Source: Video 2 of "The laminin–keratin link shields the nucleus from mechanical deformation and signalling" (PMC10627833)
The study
The authors grow human breast epithelial cells (MCF10A) on laminin and other matrix proteins, and test how integrin β4, a laminin receptor that binds keratin filaments through plectin, affects cell mechanics. They compare cells expressing normal integrin β4 with cells expressing β4R1281W, a mutant with lower affinity for plectin.

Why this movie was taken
It shows one β4R1281W cell; Video 1 is the normal-β4 counterpart. The cell carries Lifeact-GFP (actin) and keratin 18-mCherry (keratin filaments) and sits on a round laminin pattern, 30 µm across, on soft silicone (12 kPa PDMS). Spinning-disc confocal. The panels are not labelled by marker; from the caption order, left is probably actin and right keratin. Grey is fluorescence. Blue arrows are local velocities computed by particle image velocimetry from successive frames; colour scale 1.5 to 5 nm/s, reference arrow 20 nm/s. Methods give one image every 4 s; no clock is printed. Scale bar 20 µm.

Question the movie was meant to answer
How do the actin and keratin networks move in this cell: where, in what direction and how fast?

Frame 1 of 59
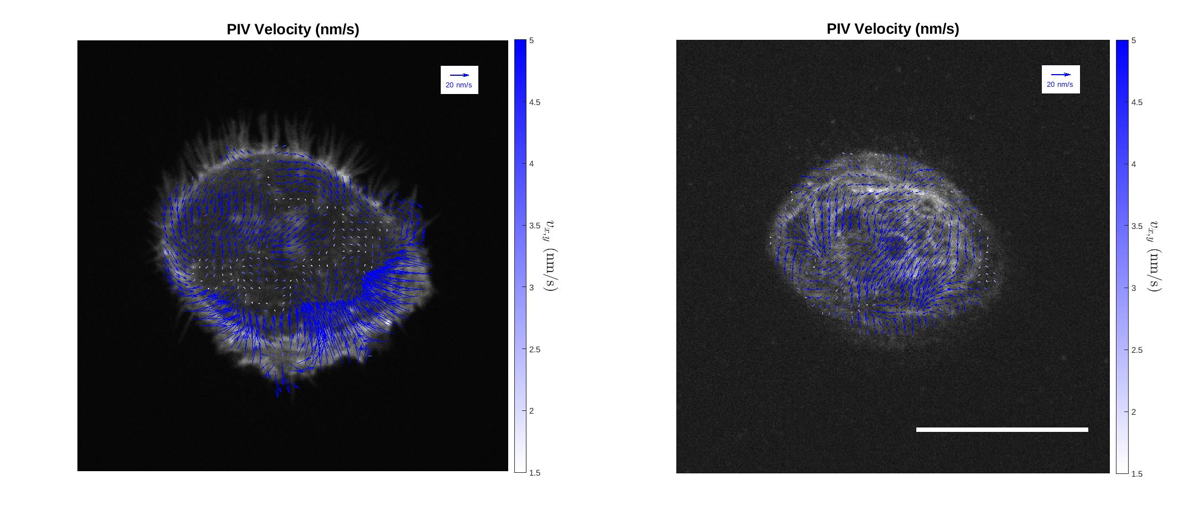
This is a single breast epithelial cell held on a laminin disc, where two filament networks share one cytoplasm. Actin polymerises at the margin and is normally carried inward by that growth and by myosin II contraction, while adhesions resist the flow by gripping the matrix. Keratin forms a long-lived, stretch-resistant mesh that has no motor-driven contraction of its own. It moves largely when actin or microtubule motors drag it. Integrin β4 normally ties keratin to laminin through plectin, which also binds actin, so weakening the β4–plectin bond with R1281W tests whether keratin loses an anchor and how both networks then move.

The cell is already spread and polarised. Along one flank, a broad actin-rich lamella has long velocity vectors pointing inward, the longest exceeding the 20 nm/s reference, which fits retrograde flow. A few vectors at its outermost tip point outward, possibly local protrusion. The opposite margin carries a thin actin rim with spikes, either filopodia or retraction fibres, and slower, partly tangential motion. Actin is slowest in patches of the interior. Keratin forms a cage of curved bundles that stops short of the lamella, and it moves at a few nm/s without the fast peripheral band. One velocity field cannot show whether these motions persist or are coupled.

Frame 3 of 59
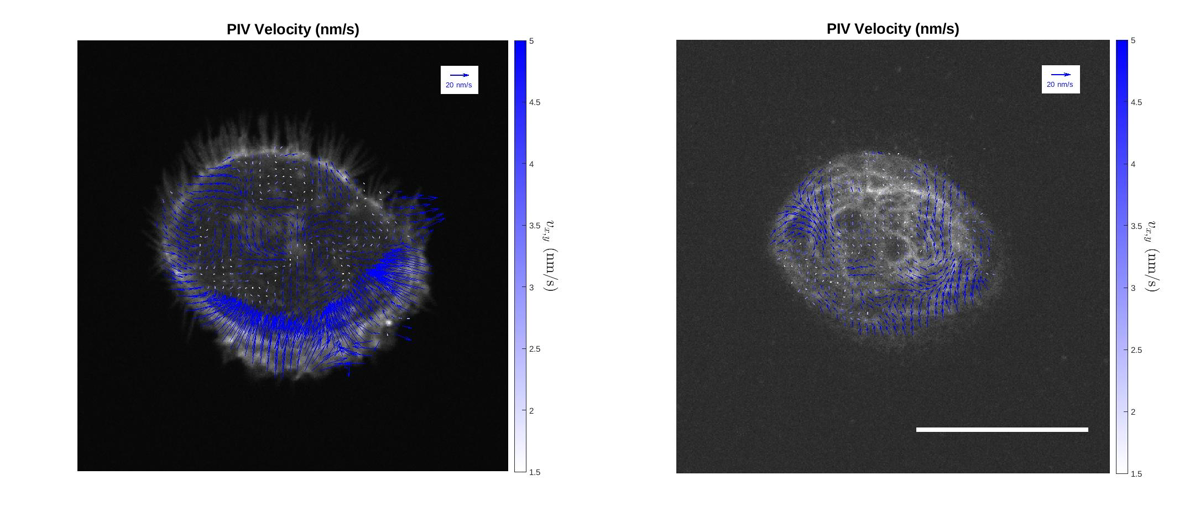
The lamella keeps feeding actin inward. Its inward flow persists through these 8 s and now forms a more continuous band along the flank, converging on the cell body. Speed drops sharply at the inner edge, so filaments arriving there must accumulate, leave the focal plane or disassemble. In other spreading cells, myosin II contraction and filament turnover share this zone.

The margin is not quite in balance. The lamella tip draws back by about half a micrometre as its outward vectors disappear, so inflow now slightly exceeds assembly there. At the neighbouring shoulder, outward vectors appear where the outline gains a similar distance, so a small protrusion or ruffle is probably starting.

Keratin motion has become patchier, with the central cage nearly still and slow movement left toward the lamella side and the far end. Actin may be tugging the keratin facing the lamella. However, a few nm/s is only about 10–20 nm per interval, so these shifting slow vectors, like those in the actin interior, may be mostly noise.

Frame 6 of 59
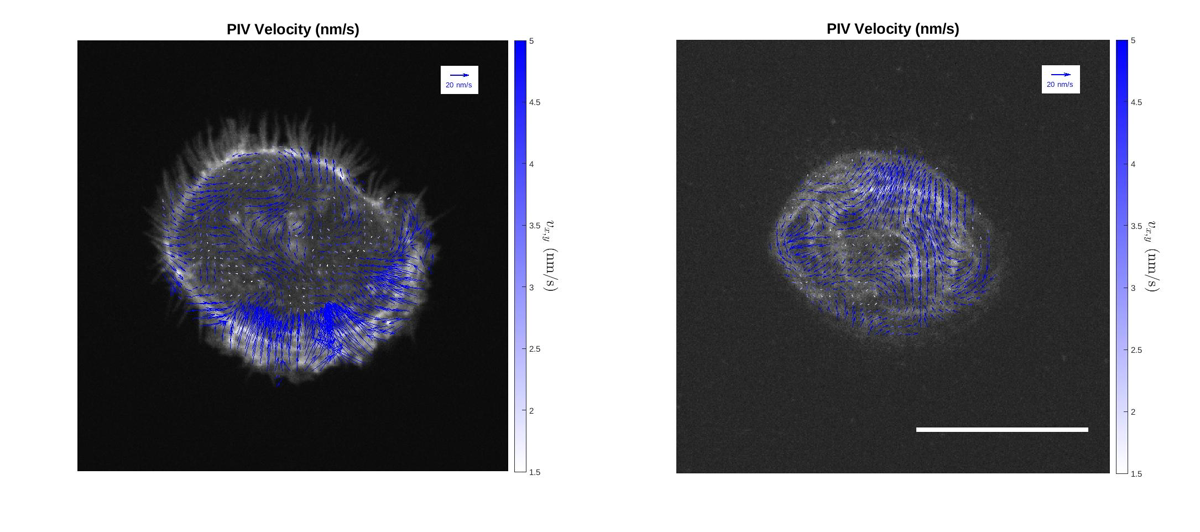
The lamella keeps drawing actin inward. Over these 12 s the inward band survives every interval, as expected of a sustained treadmill of edge assembly and myosin pull. Within it, the fastest convergence shifts: a strong focus on the far flank softens, and by the end vectors crowd into two spots along the inner edge of the lamella. Myosin contraction or adhesion grip may vary locally, though spots that relocate every few seconds could also be tracking scatter.

The shoulder and the flank below it push outward by about 1 µm where outward vectors appeared, and the vectors then turn tangential. Assembly there probably outpaced inflow briefly, or a ruffle opened; either way, the vectors marked a real change of outline.

Keratin shows no comparable steady stream. Its moving patch jumps from the far end to the side opposite the lamella, while the keratin facing the lamella slows despite fast actin nearby. That weakens my idea that actin flow tugs it there. The patches may be brief shifts of the network or noise, and the cage itself keeps its overall shape.

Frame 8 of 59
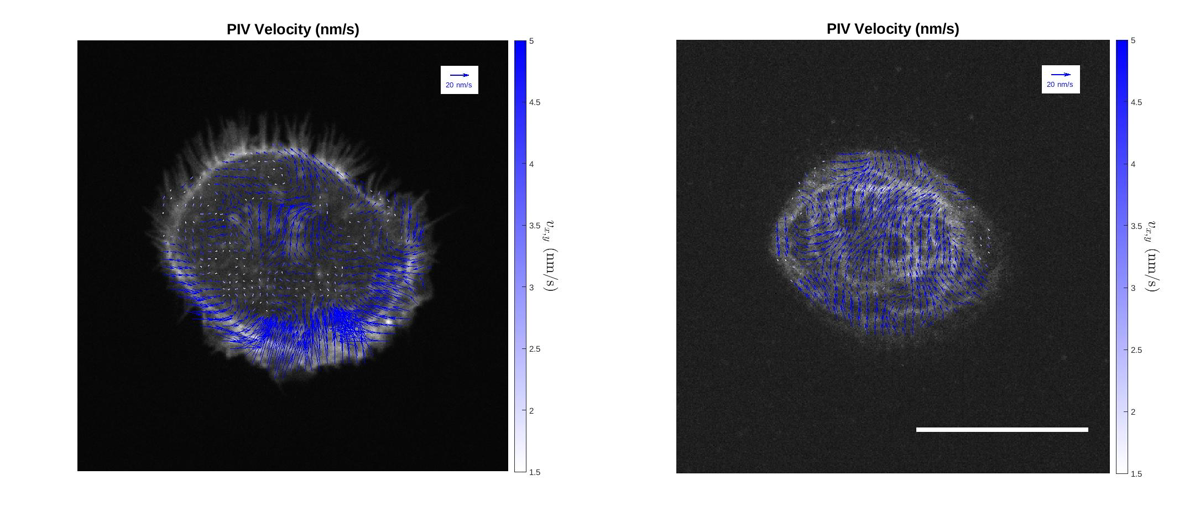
The lamella still works as a steady actin treadmill: over these 8 s, inflow continues all along the flank and wraps around both sides of the cell, while the outline changes little apart from a slight withdrawal of the newest lobe below the shoulder. The two fast spots at its inner edge fade into a more even band, with a brief focus toward the shoulder, then reappear almost where they were. This makes my tracking-scatter explanation a little less likely. Some local feature, such as a contractile actin bundle or a change in adhesion grip, may speed flow there, though bright texture could also bias tracking at fixed sites.

Away from the lamella, a central actin patch moves for two intervals while much of the surrounding interior stays slow. Keratin motion is redistributed first, leaving a quiet zone toward the lamella, and then covers most of the cage, including that side. This could be brief shared motion around the nucleus, but the bundles keep their arrangement, so tracking noise remains possible. Nearly still actin elsewhere argues against drift of the whole cell.

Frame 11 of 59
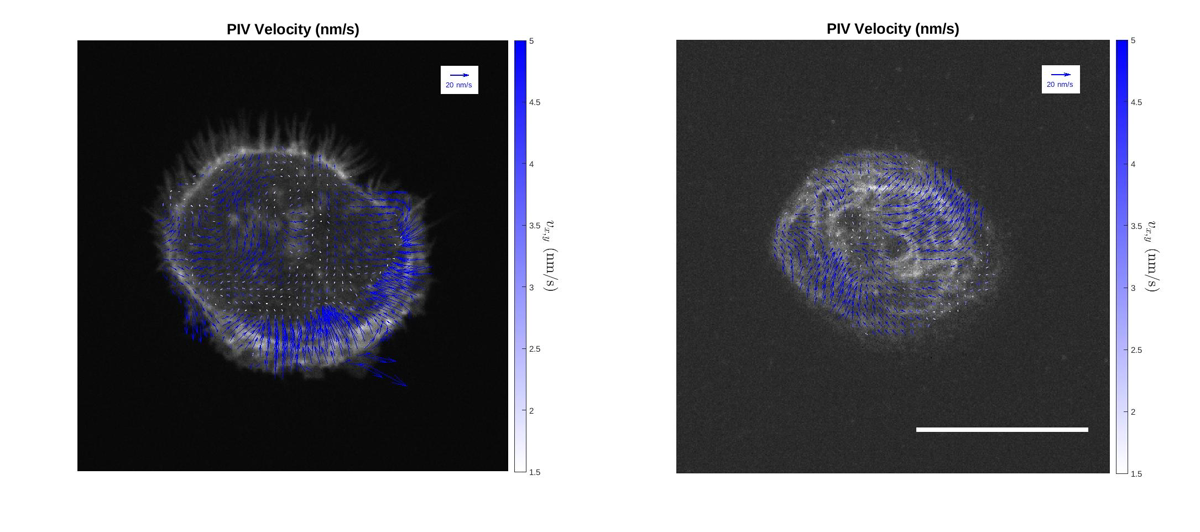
The lamella keeps drawing actin inward while pushing out faint new lobes at two places. Over these 12 s its edge toward the shoulder gains roughly 1 µm, and so does the edge toward the opposite flank. Long outward vectors appear at both places, so they probably report real protrusion or unfolding ruffles in dim actin, although their changing lengths and directions remain unreliable. Assembly there seems briefly to outrun inflow.

Behind the edge, the fast zone extends along the flank toward the shoulder, where dense inward vectors persist through all three intervals. Stronger local myosin pull or weaker adhesion grip there could explain this. Of the two earlier fast spots, both blur into a broader band, and only the one nearer the shoulder is distinct at the end, so a fixed contractile feature remains plausible there.

The central actin patch changes direction, then fades as slow motion appears to one side. Keratin's cage-wide movement also fades at once, returning patchily and ending in two opposite sectors around a quieter centre. Keratin on that same side moves in the last two intervals, possibly with the actin there, but the overlap is partial. The bundles keep their arrangement, so keratin still shows no sustained flow matching the lamella's.

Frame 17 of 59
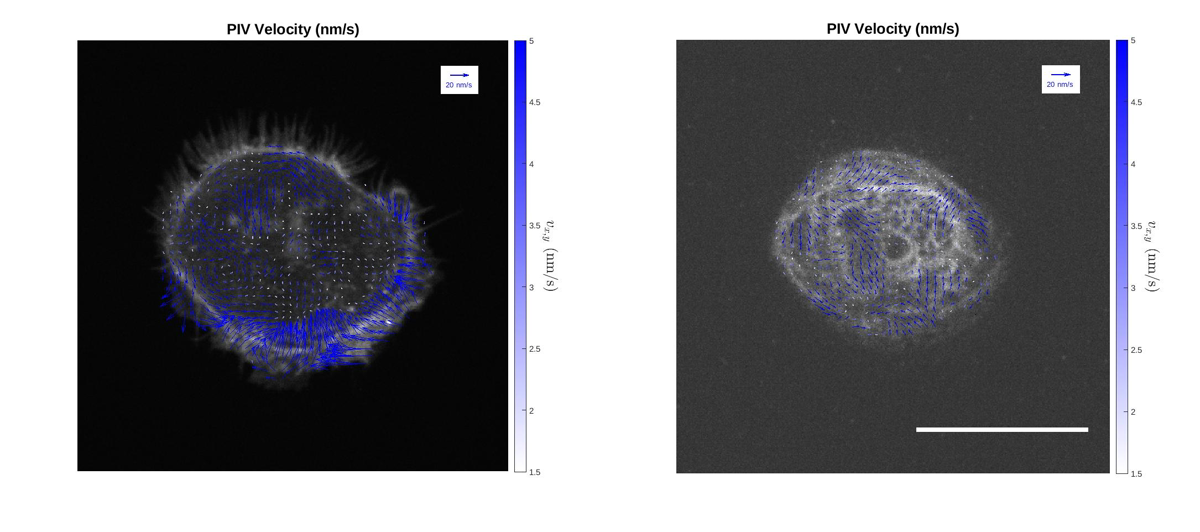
The lamella is now pushing parts of its margin outward while its actin band keeps flowing inward. A faint, uneven veil grows about 2 µm at the tip, and smaller lobes appear on the opposite flank and below the shoulder. New actin assembly at these sites probably outpaces retrograde flow, although thin ruffles could look similar. Outward vectors at the tip and then at the opposite flank coincide with this growth, so even short-lived ones carry some information, though the changing outline is the better measure. The earlier lobe on the shoulder side shrinks back meanwhile, so protrusion is moving along the edge rather than rising everywhere.

The dense inflow toward the shoulder weakens, then partly returns. I dismissed the farther fast spot too early: it reappears strongly midway before blurring again, while the shoulder-side spot persists with small shifts. Intermittent contraction or changing adhesion grip could explain both.

Keratin does not visibly enter the new protrusions. Its slow patches switch place and direction between intervals, and brief central actin motion does not match them consistently, giving no evidence of sustained coupling.

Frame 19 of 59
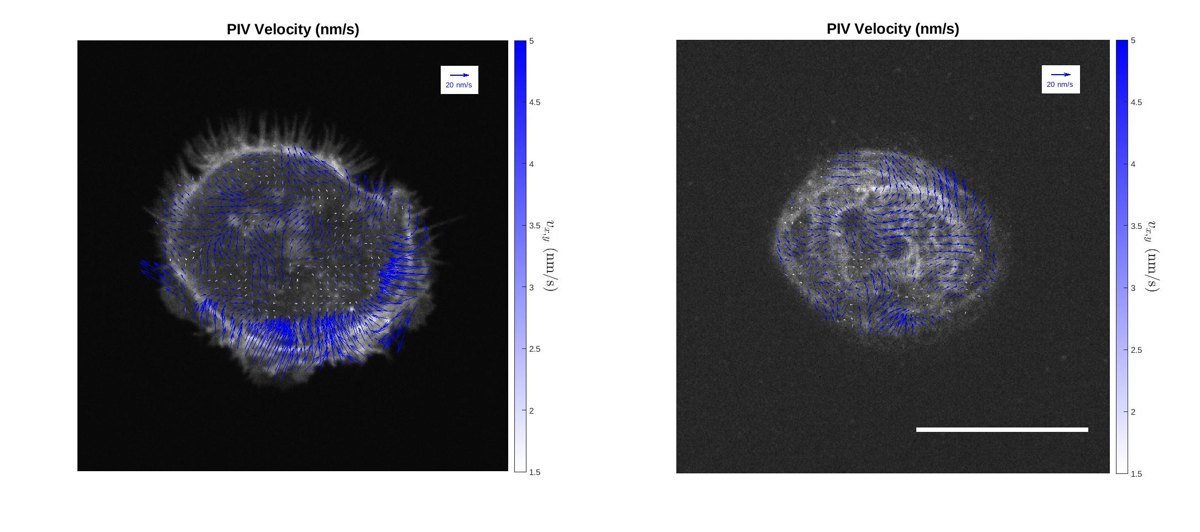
The cell shifts its protrusion from the lamella tip to the sides while the treadmill keeps running. Over these 8 s the tip veil stalls and begins to recede, but the lobes on the opposite flank and below the shoulder each push out a further 1 µm or more. Outward vectors on the opposite lobe appear just as it grows, so they probably mark real assembly or an opening ruffle, although some overrun the visible actin. The balance of assembly and inflow is therefore set locally.

Inflow is uneven and splayed at first, then lines up into a more regular inward band, with dense vectors at the middle of the inner edge and along the shoulder-side flank. Bright actin strands run parallel to the margin there, resembling the transverse arcs that myosin II gathers and pulls inward in other spreading cells.

Actin and keratin both move on the side away from the shoulder in the middle interval, but keratin's motion then shifts mainly toward the centre and shoulder while actin there changes direction. The keratin cage keeps its form, and sustained coupling remains unshown.

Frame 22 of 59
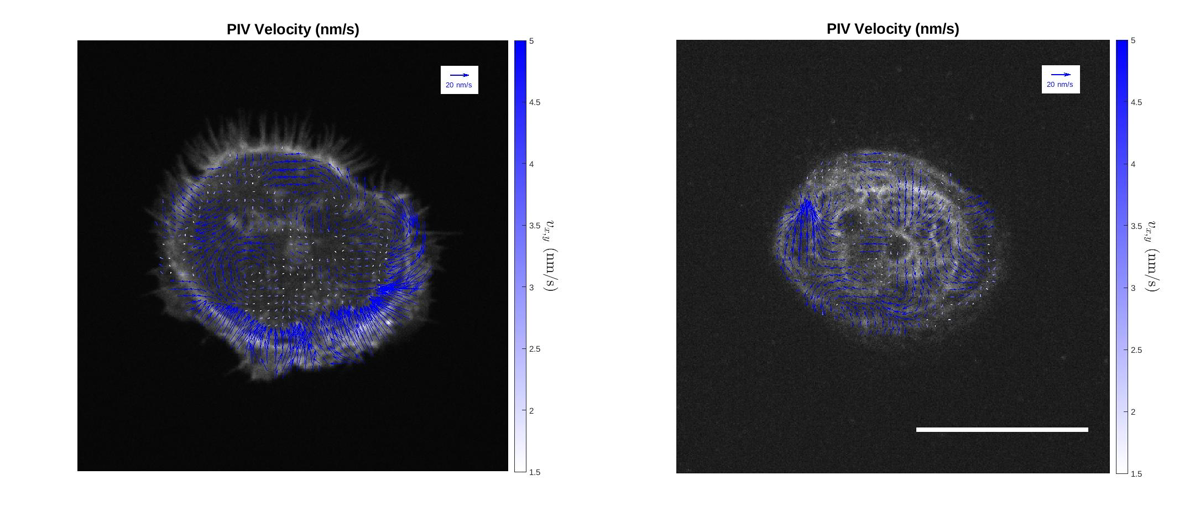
The lamella is now drawing most of its tip veil back while the actin treadmill behind it keeps running. Over these 12 s the broad, faint veil shrinks by about 1.5 µm to a narrow tab, and the neighbouring edge comes to lie close against the bright actin band. Assembly there has probably fallen below the inward flow, or a thin ruffle has folded back. The side lobes largely remain, so the switch is local.

Inflow splits into separate streams, then rejoins as a band running up the shoulder-side flank. Its strongest focus ends where lamella and shoulder flank meet, consistent with locally variable myosin pull or adhesion grip.

Keratin motion shifts widely, then gathers into a fast convergent patch on the side away from the shoulder. Interior actin also moves there, but in a differently organised, swirling pattern. The patch lasts one interval and the cage keeps its shape, so a brief tug or a tracking error is likelier than sustained flow.

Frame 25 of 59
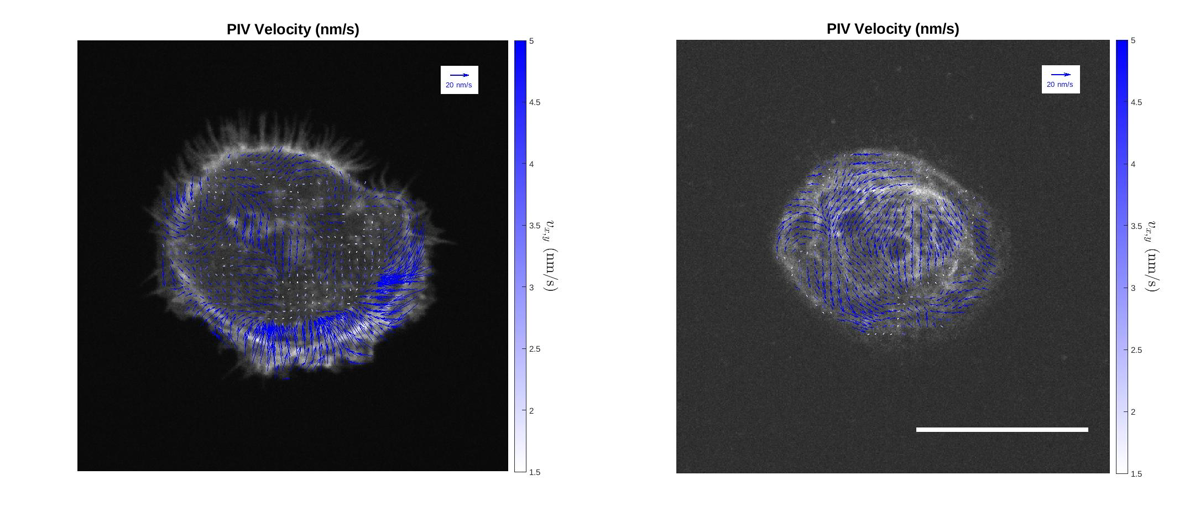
The lamella keeps its actin treadmill running and starts protruding beside the stretch it has just lost. Over these 12 s the withdrawn tip stays low and its remaining tab recedes slightly, while thin scalloped lobes advance nearly 1 µm along the shoulder-side edge and the shoulder flank itself gains about as much. Assembly probably outpaces inflow there, though unfolding ruffles could look similar. Protrusion thus seems to move to a neighbouring sector rather than refilling the same one. Inflow briefly concentrates at the middle of the inner edge, then builds into a dense inward stream on the shoulder-side flank while the middle spot persists. That again fits uneven myosin pull or adhesion grip.

Keratin's fast convergent patch vanishes at once; another forms on the shoulder side midway and is gone by the next interval. Slow, curving motion then spans most of the cage, including the shoulder-side interior where actin is nearly still, so actin there is unlikely to be driving it. The patches swing too much to show a flow, but the central mesh as a whole now sits about 0.2 µm nearer the shoulder flank than at the start, hinting at a slow drift beneath them.

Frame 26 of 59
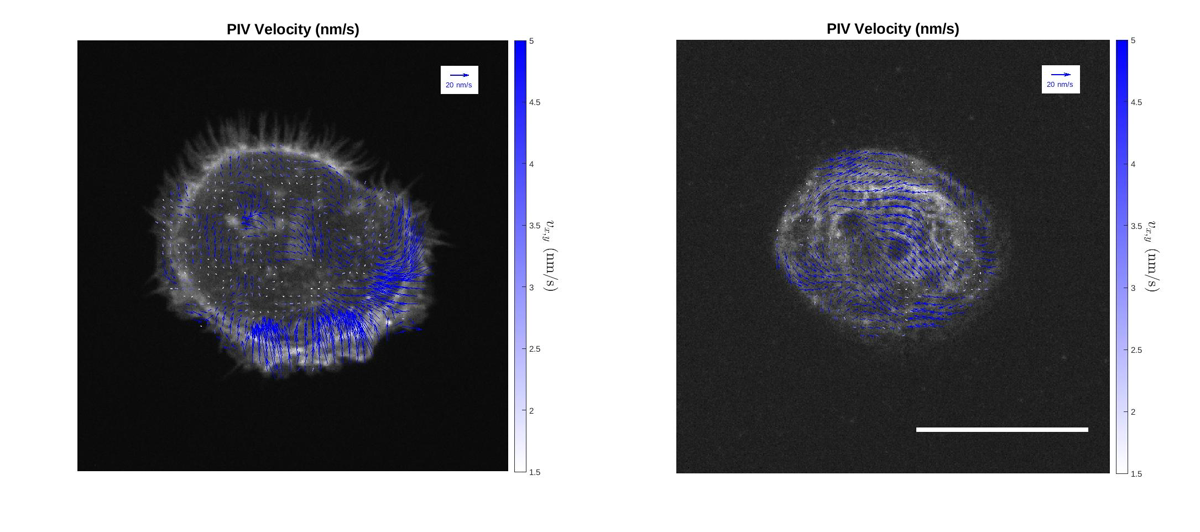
The lamella keeps its actin treadmill running, and the inflow regroups where it has done so before. Over these 4 s, the band along the inner edge separates again into two fast spots, while the stream on the shoulder-side flank spreads into a broader inward sheet. The return of both spots supports a lasting local cause, such as a contractile bundle or weaker adhesion grip. The marginal lobes toward the shoulder hold their ground while the tip tab shortens slightly, so the balance of assembly and inflow still differs along the edge.

Keratin still moves slowly across most of the cage, but over its upper arcs, away from the lamella, the motion appears to reverse, and the centre now heads obliquely toward the lamella and shoulder flank. Nearby actin flows inward, roughly against it, which argues against simple actin drag. A step this small may be tracking noise, and real to-and-fro motion is also possible. One interval adds almost nothing to the slow displacement of the mesh, and the bundles and round gaps keep their arrangement.

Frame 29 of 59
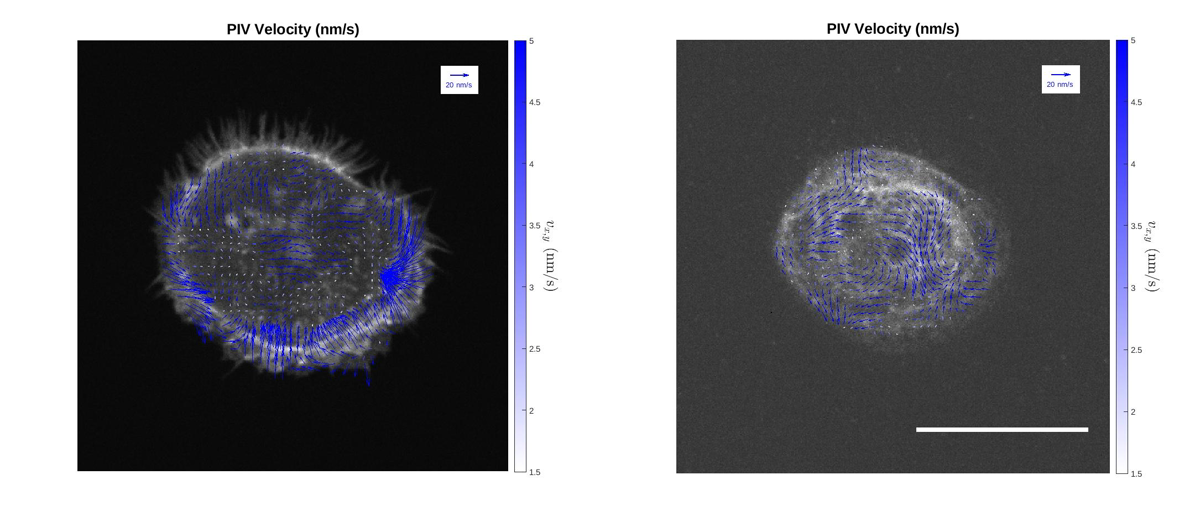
The lamella keeps its actin treadmill running while its strongest convergence moves along the edge. Over these 12 s the two inner-edge spots persist for one interval, then merge into a more even inward band. By the end, fast flow converges tightly where the lamella meets the shoulder-side flank, close to the earlier focus there. A bright actin strand along the inner edge also becomes more continuous, perhaps as inflowing filaments are gathered into a myosin-rich arc. Slower inflow strengthens on the opposite flank in the last two intervals. The lamella's shoulder-side edge gains a little as the lobes on the shoulder flank draw back about half a micrometre.

Keratin's broad motion largely drops out at once, leaving a patch facing the lamella. Most of the cage then moves roughly toward the lamella, against the actin inflow there, before breaking into swirling, divergent streams. These reversals mostly cancel, but not completely: the centre of the mesh has moved roughly a quarter of a micrometre toward the shoulder flank since the start while keeping its main arc and gaps. That is only 2–3 nm/s, too slow to be read reliably from one interval.

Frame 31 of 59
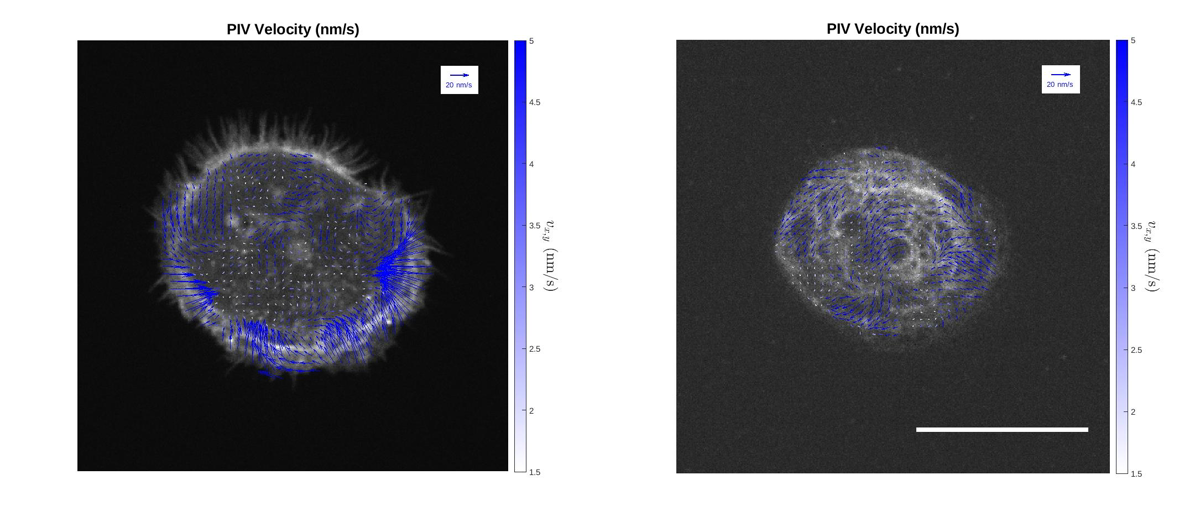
The lamella keeps its actin treadmill running, and inflow redistributes around the margin. Over these 8 s the tight focus near the shoulder-side flank first relaxes as inflow evens out along the inner edge. It then returns as a broader inward fan, while the inner-edge band splits again into two fast spots. The opposite flank, slower until recently, now has a distinct fast inward stream too. Recurrence at similar sites still favours locally uneven myosin pull or adhesion grip, and the nearly steady outline suggests that edge assembly roughly keeps pace.

Keratin's swirls give way to a fast stream through the shoulder-side cage, which breaks up within one interval into slower motion spread over both sides. Some now lies beside the fast actin on the shoulder flank, but one interval cannot show coupling. The mesh keeps the same main arc and round gaps throughout, so the swirls are brief shifts or tracking noise rather than rearrangement of the bundles.

